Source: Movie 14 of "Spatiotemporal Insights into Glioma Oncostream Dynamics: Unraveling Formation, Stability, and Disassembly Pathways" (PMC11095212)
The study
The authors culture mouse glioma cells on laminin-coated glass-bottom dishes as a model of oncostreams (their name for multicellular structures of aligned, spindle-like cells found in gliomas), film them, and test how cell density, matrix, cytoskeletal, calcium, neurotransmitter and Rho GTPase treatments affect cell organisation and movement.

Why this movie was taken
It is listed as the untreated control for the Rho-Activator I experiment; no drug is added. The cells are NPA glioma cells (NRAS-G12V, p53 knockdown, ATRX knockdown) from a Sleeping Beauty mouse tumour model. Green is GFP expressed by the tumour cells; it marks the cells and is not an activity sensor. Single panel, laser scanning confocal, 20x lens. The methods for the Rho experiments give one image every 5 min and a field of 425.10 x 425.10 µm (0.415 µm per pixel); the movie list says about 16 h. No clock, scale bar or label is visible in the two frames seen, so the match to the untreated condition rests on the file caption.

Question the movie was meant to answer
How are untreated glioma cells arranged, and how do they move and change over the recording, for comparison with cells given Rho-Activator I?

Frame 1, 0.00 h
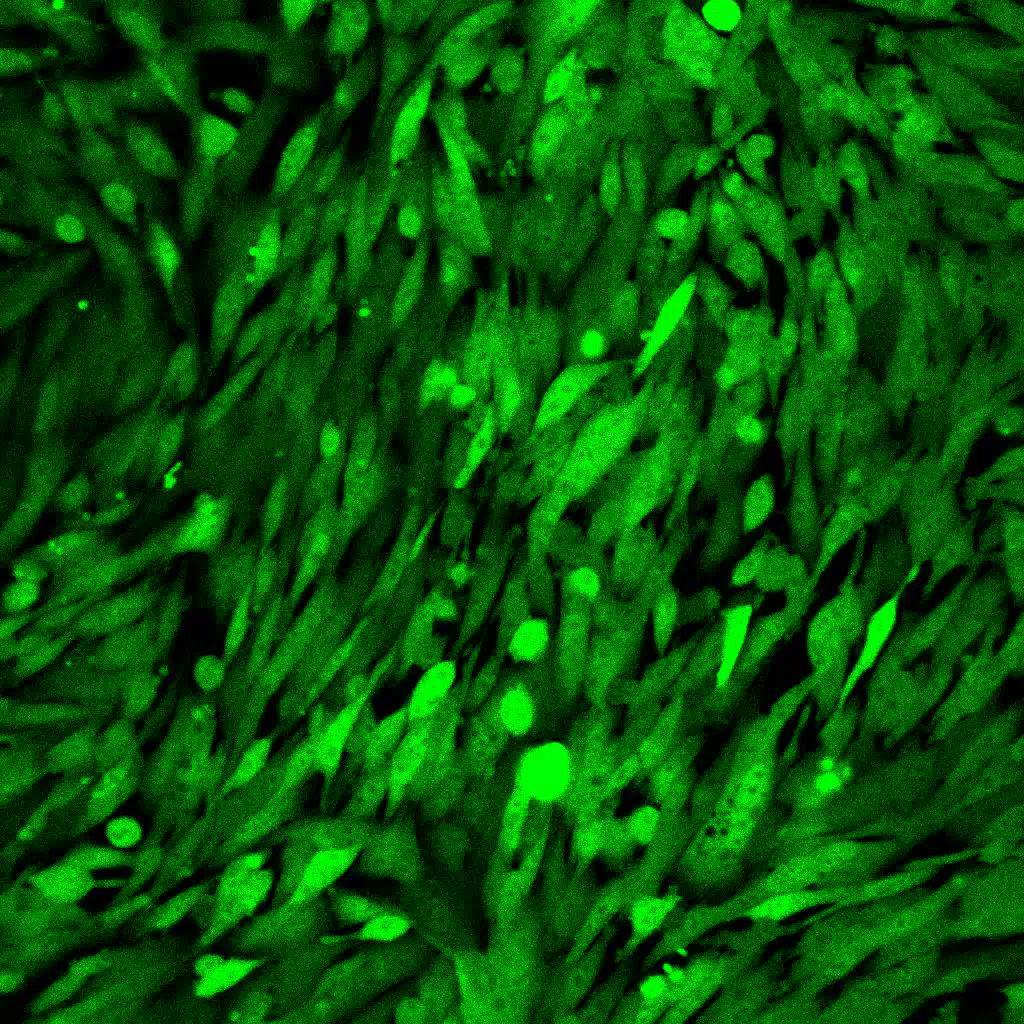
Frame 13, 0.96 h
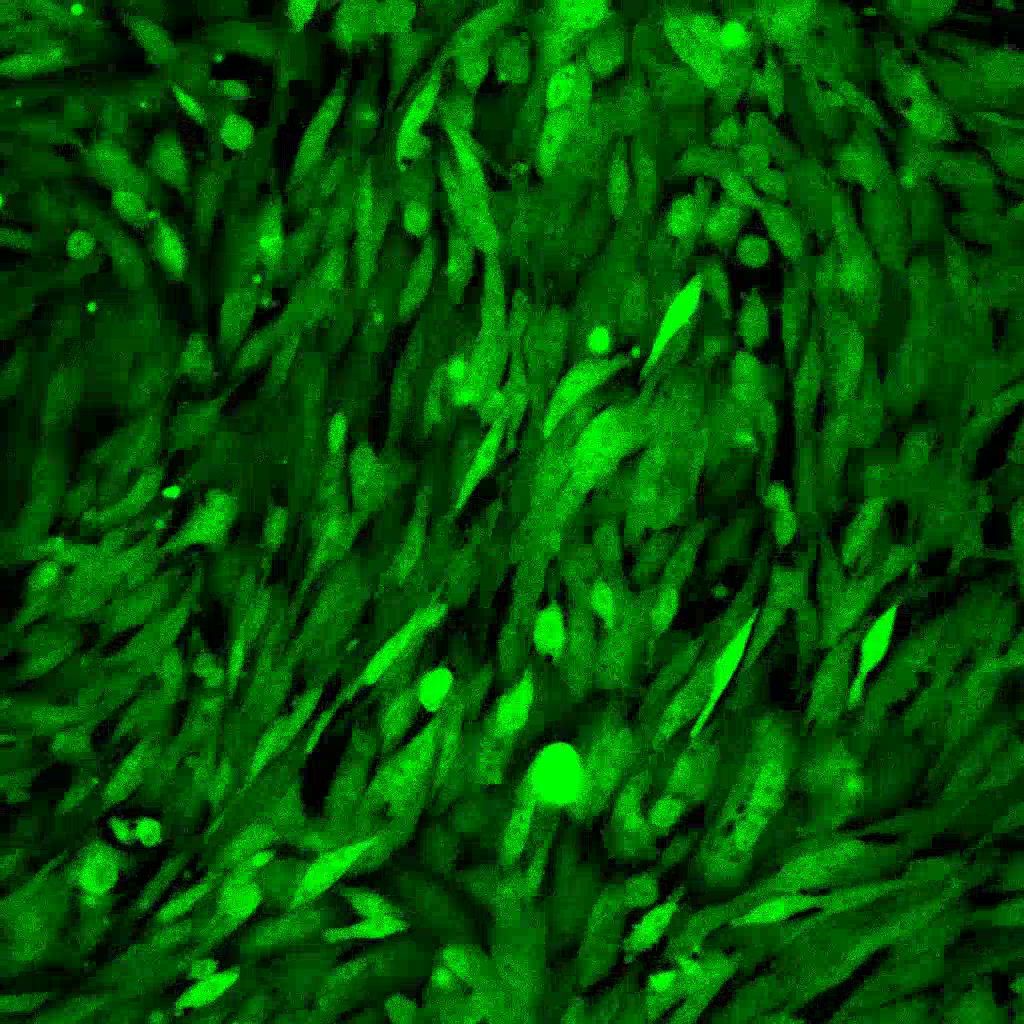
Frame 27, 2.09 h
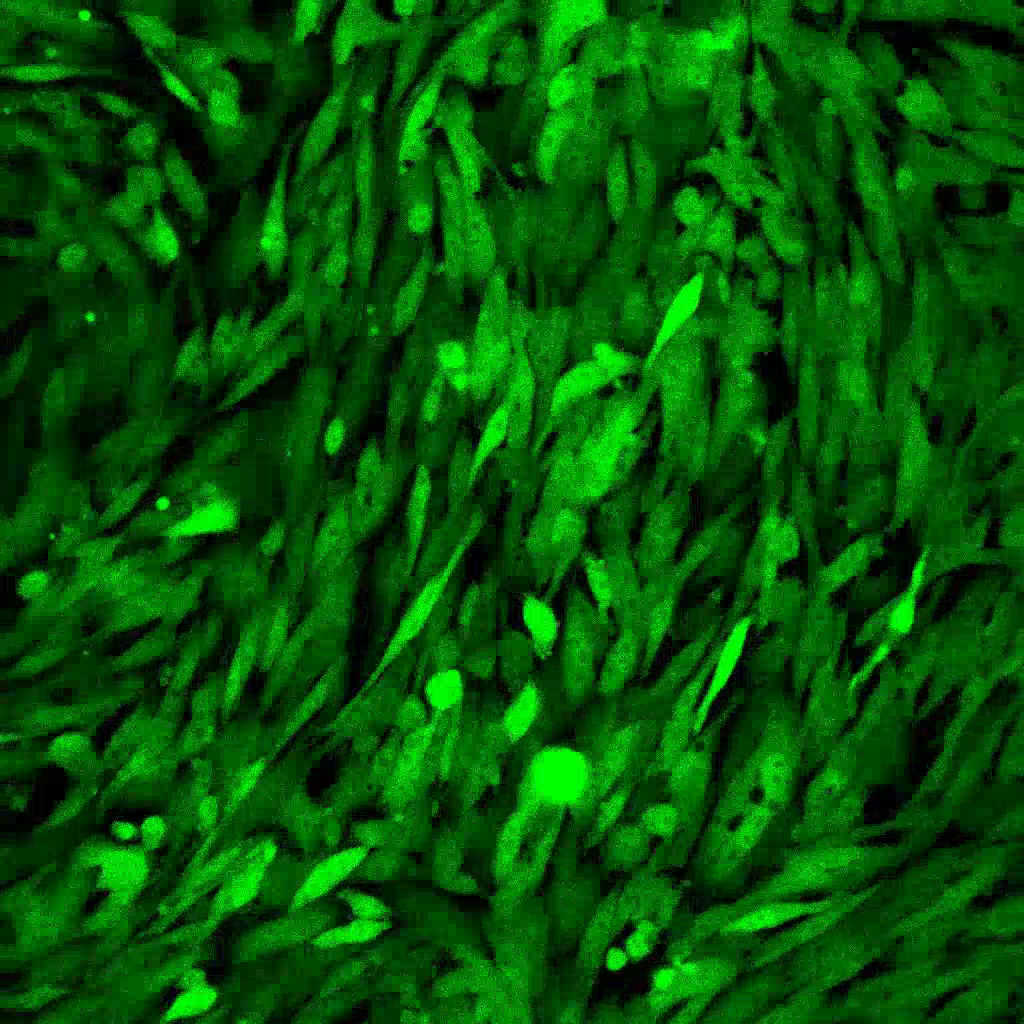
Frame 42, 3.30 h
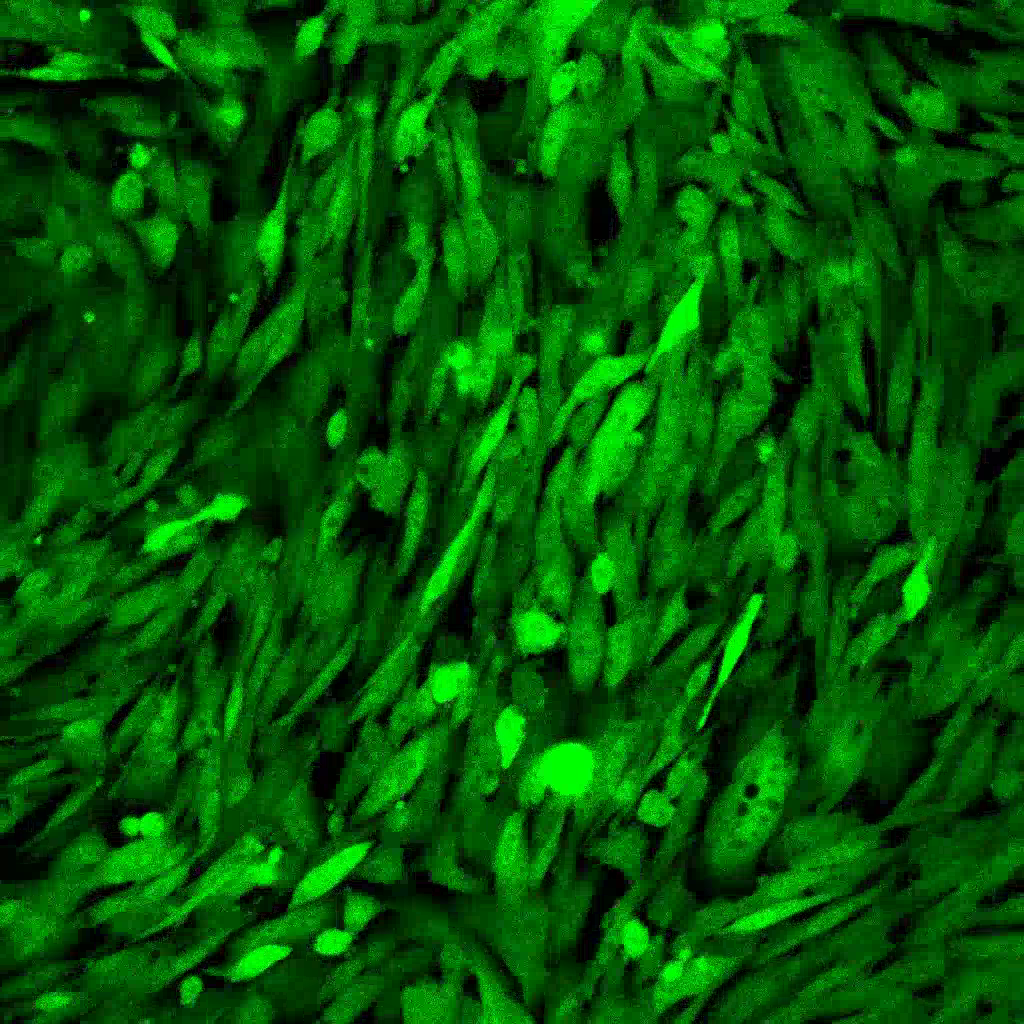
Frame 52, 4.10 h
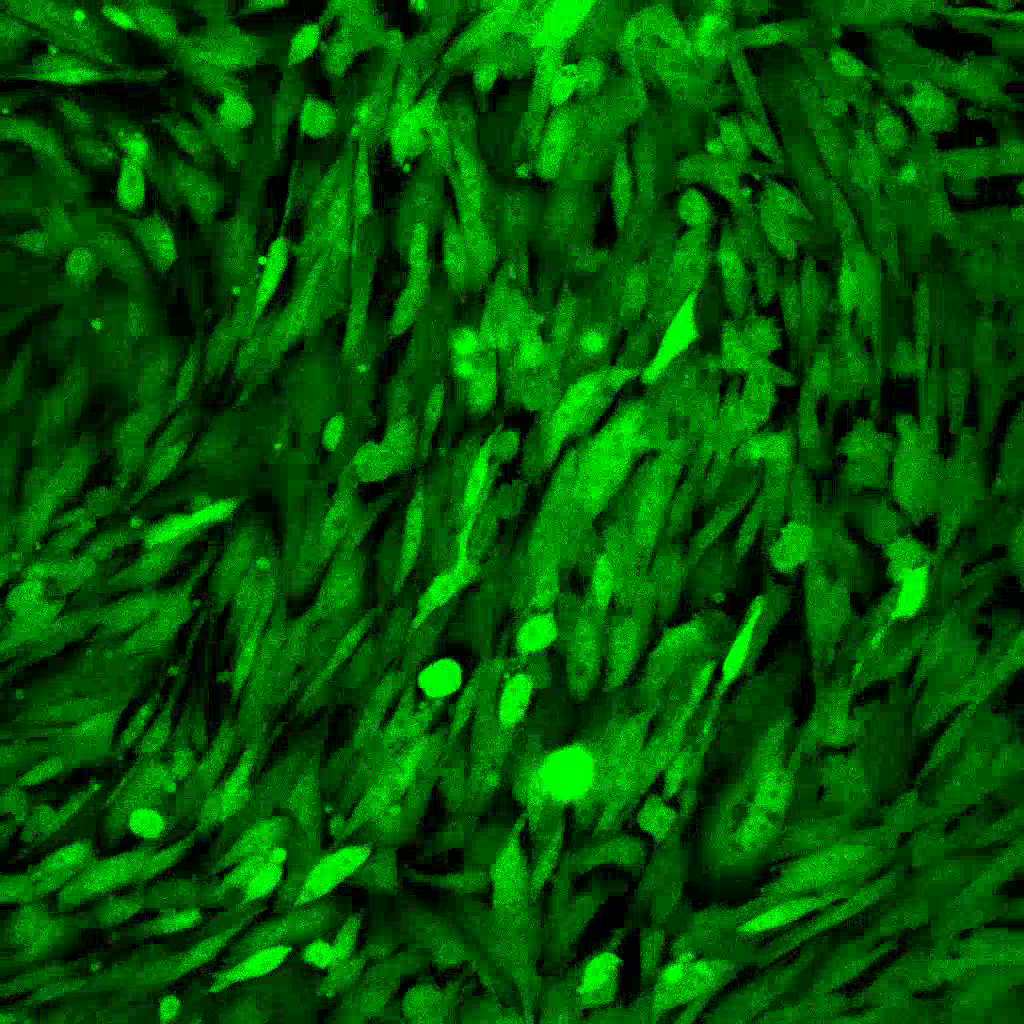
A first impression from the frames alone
Large GFP-free voids form or persist in several cells, and one grows to about the size of a small cell. Seen: the lower-right cell starts with small inclusions, shows a void about 5 µm wide near 3.3 h, then a slit at about 9.6 h that opens to about 12-14 µm by 11-12 h and rounds by 14 h. The top-right cell shows two adjoining voids from about 8.7 h that become one near 12.4 h. A mid-field cell carries a smaller round void from about 5.5 to 10 h. By 15-16 h, small dark spots dot more cells in the centre and right. Established: hyperactive Ras can drive macropinosome accumulation and a vacuolating, non-apoptotic death (methuosis) in glioma cells, and these cells carry NRAS-G12V. Inference: the voids may be swollen or fused macropinosomes in untreated cells. Engulfment of a GFP-poor neighbour, nuclei appearing as shadows, or holes through thin cells are alternatives. The cells do not visibly die, so the link to death is not shown.

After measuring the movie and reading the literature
Large dark cavities open inside untreated glioma cells
In two films of untreated mouse glioma cells, five cells out of several hundred carried round cavities without fluorescent protein, one growing to about 13 µm across, most likely vacuoles of a kind already known in cells with overactive Ras, although what fills them was never tested.

What fills these voids cannot be tested here: there is one focal plane, one cytoplasmic label and no cell line without NRAS-G12V. The dark spaces themselves are real.

Three cells in this movie carry clear, lasting voids, among roughly 300. In the large lower-right cell two spots beside the nucleus swell to about 7 µm by 2 h. The upper then shrinks; the lower pales, as though leaving the plane. A second void appears as a pale slit before 9 h, slides to the lower pole and becomes a disc about 13 µm across by 12 h. Its area goes from about 80 to 142 µm2 and then levels off; the missing signal rises several-fold and eases back. The rim is closed in 23 of 23 sampled frames, by a small margin early on. Contrast of the nucleoli in this cell fell just before the slit, so a change of depth may have brought it into view; the later widening had no further trend in that measure. Of the three cells, only this one shows growth to the size of a small cell.

Parts of the first account do not hold. Fusion at top right is not shown: one void drops out in a single frame and the other does not enlarge. The mid-field void lasts to the end. A late rise in small spots was not demonstrated, and most tiny dots look like nucleoli.

The other untreated control has two clear cases, one opening to 7-9 µm within about an hour, and the Rho-inhibitor movie one small case. Three further movies showed none, but were only sampled. Six cells in three movies is therefore the whole basis.

An intracellular vacuole is the best reading (0.7). A surface cleft is the main rival (0.17), then an engulfed cell (0.08). A macropinosome origin is plausible, not shown. Death by vacuolation is unsupported: no host was seen to lyse.

The text and Figs S6, S7 and 9 do not mention or mark the voids. The nearest paper opened, PMC3118192, describes Ras- and drug-induced macropinosome vacuoles that fill and kill glioma cells; survivable Ras-dependent vacuoles are known in senescent cells. What is left is modest: sparse voids without visible death in untreated NRAS-driven glioma cultures. Dextran uptake with a membrane dye and z-stacks, with and without EIPA, would decide.

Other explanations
1) Cleft, surface invagination or through-hole coming into the plane: 0.17. For: slit begins near the cell margin beside an outside gap, pale at first, and nucleolar contrast changed shortly before. Against: rim closed in 23 of 23 sampled frames, it moves across the cell and rounds with no further focus trend. 
2) Engulfed GFP-poor cell: 0.08. For: size, non-zero interior, flattened nuclear side; dim cells overlie a bright cell in Movie 8. Against: no entry seen, smooth core (SD 4.6-7.3), core darkens; but a digested or deeper cell could also change. 
3) Nuclear or nucleolar shadow: 0.02 for the large voids (GFP is nuclear-enriched here); likely for most tiny dots. 
4) Compression or display artefact: 0.03. Movie 8 shows the same with light compression. 
ER-derived and lysosomal vacuoles fall within the vacuole class and cannot be separated here.

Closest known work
Nearest, opened in passages: PMC3118192. It describes activated-Ras and MIPP vacuoles in glioma cells, formed by coalescing macropinosomes. Same: glioma, Ras, large pale vacuoles. Differs: overexpression or drug, cytoplasm filled, death; here sparse, untreated, no lysis seen. 
PMC7948989 (opened in passages): Ras-mediated macropinocytic vacuoles in senescent cells without death; not glioma, and senescence is untested here. 
PMC11542918 (opened in passages): reversible giant single vacuole in detached, actin-disrupted epithelial cells; not formed in adherent cells. 
PMC6468498 (opened in passages): drug-induced vacuoles in glioblastoma lines. 
Not opened, abstracts only: PMC9865596 and PMC4029228 (giant glioma cells), PMC10907354 (entosis). 
Left as new: only that sparse large voids occur in untreated NRAS-G12V mouse glioma cultures.

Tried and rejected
Whole-field focus drift and repeated frames: not found. Local focus change in the main cell: found, before the slit, so part of its appearance may be depth. Fusion at top right: not supported. Rise in spots by 15-16 h: not shown, detector unspecific. Preference for giant or multinucleate cells, in my first draft: dropped, 1 of 6. General reversibility: dropped, clear shrinkage in 1 void of 1 cell. Automatic tracking failed for the mid-field and Movie 8 cells, partly repaired; frames lost or touching were not used. Two texture readings in a check leaked out of the void and were discarded. Angular void and dark oval in Movie 8: not counted.

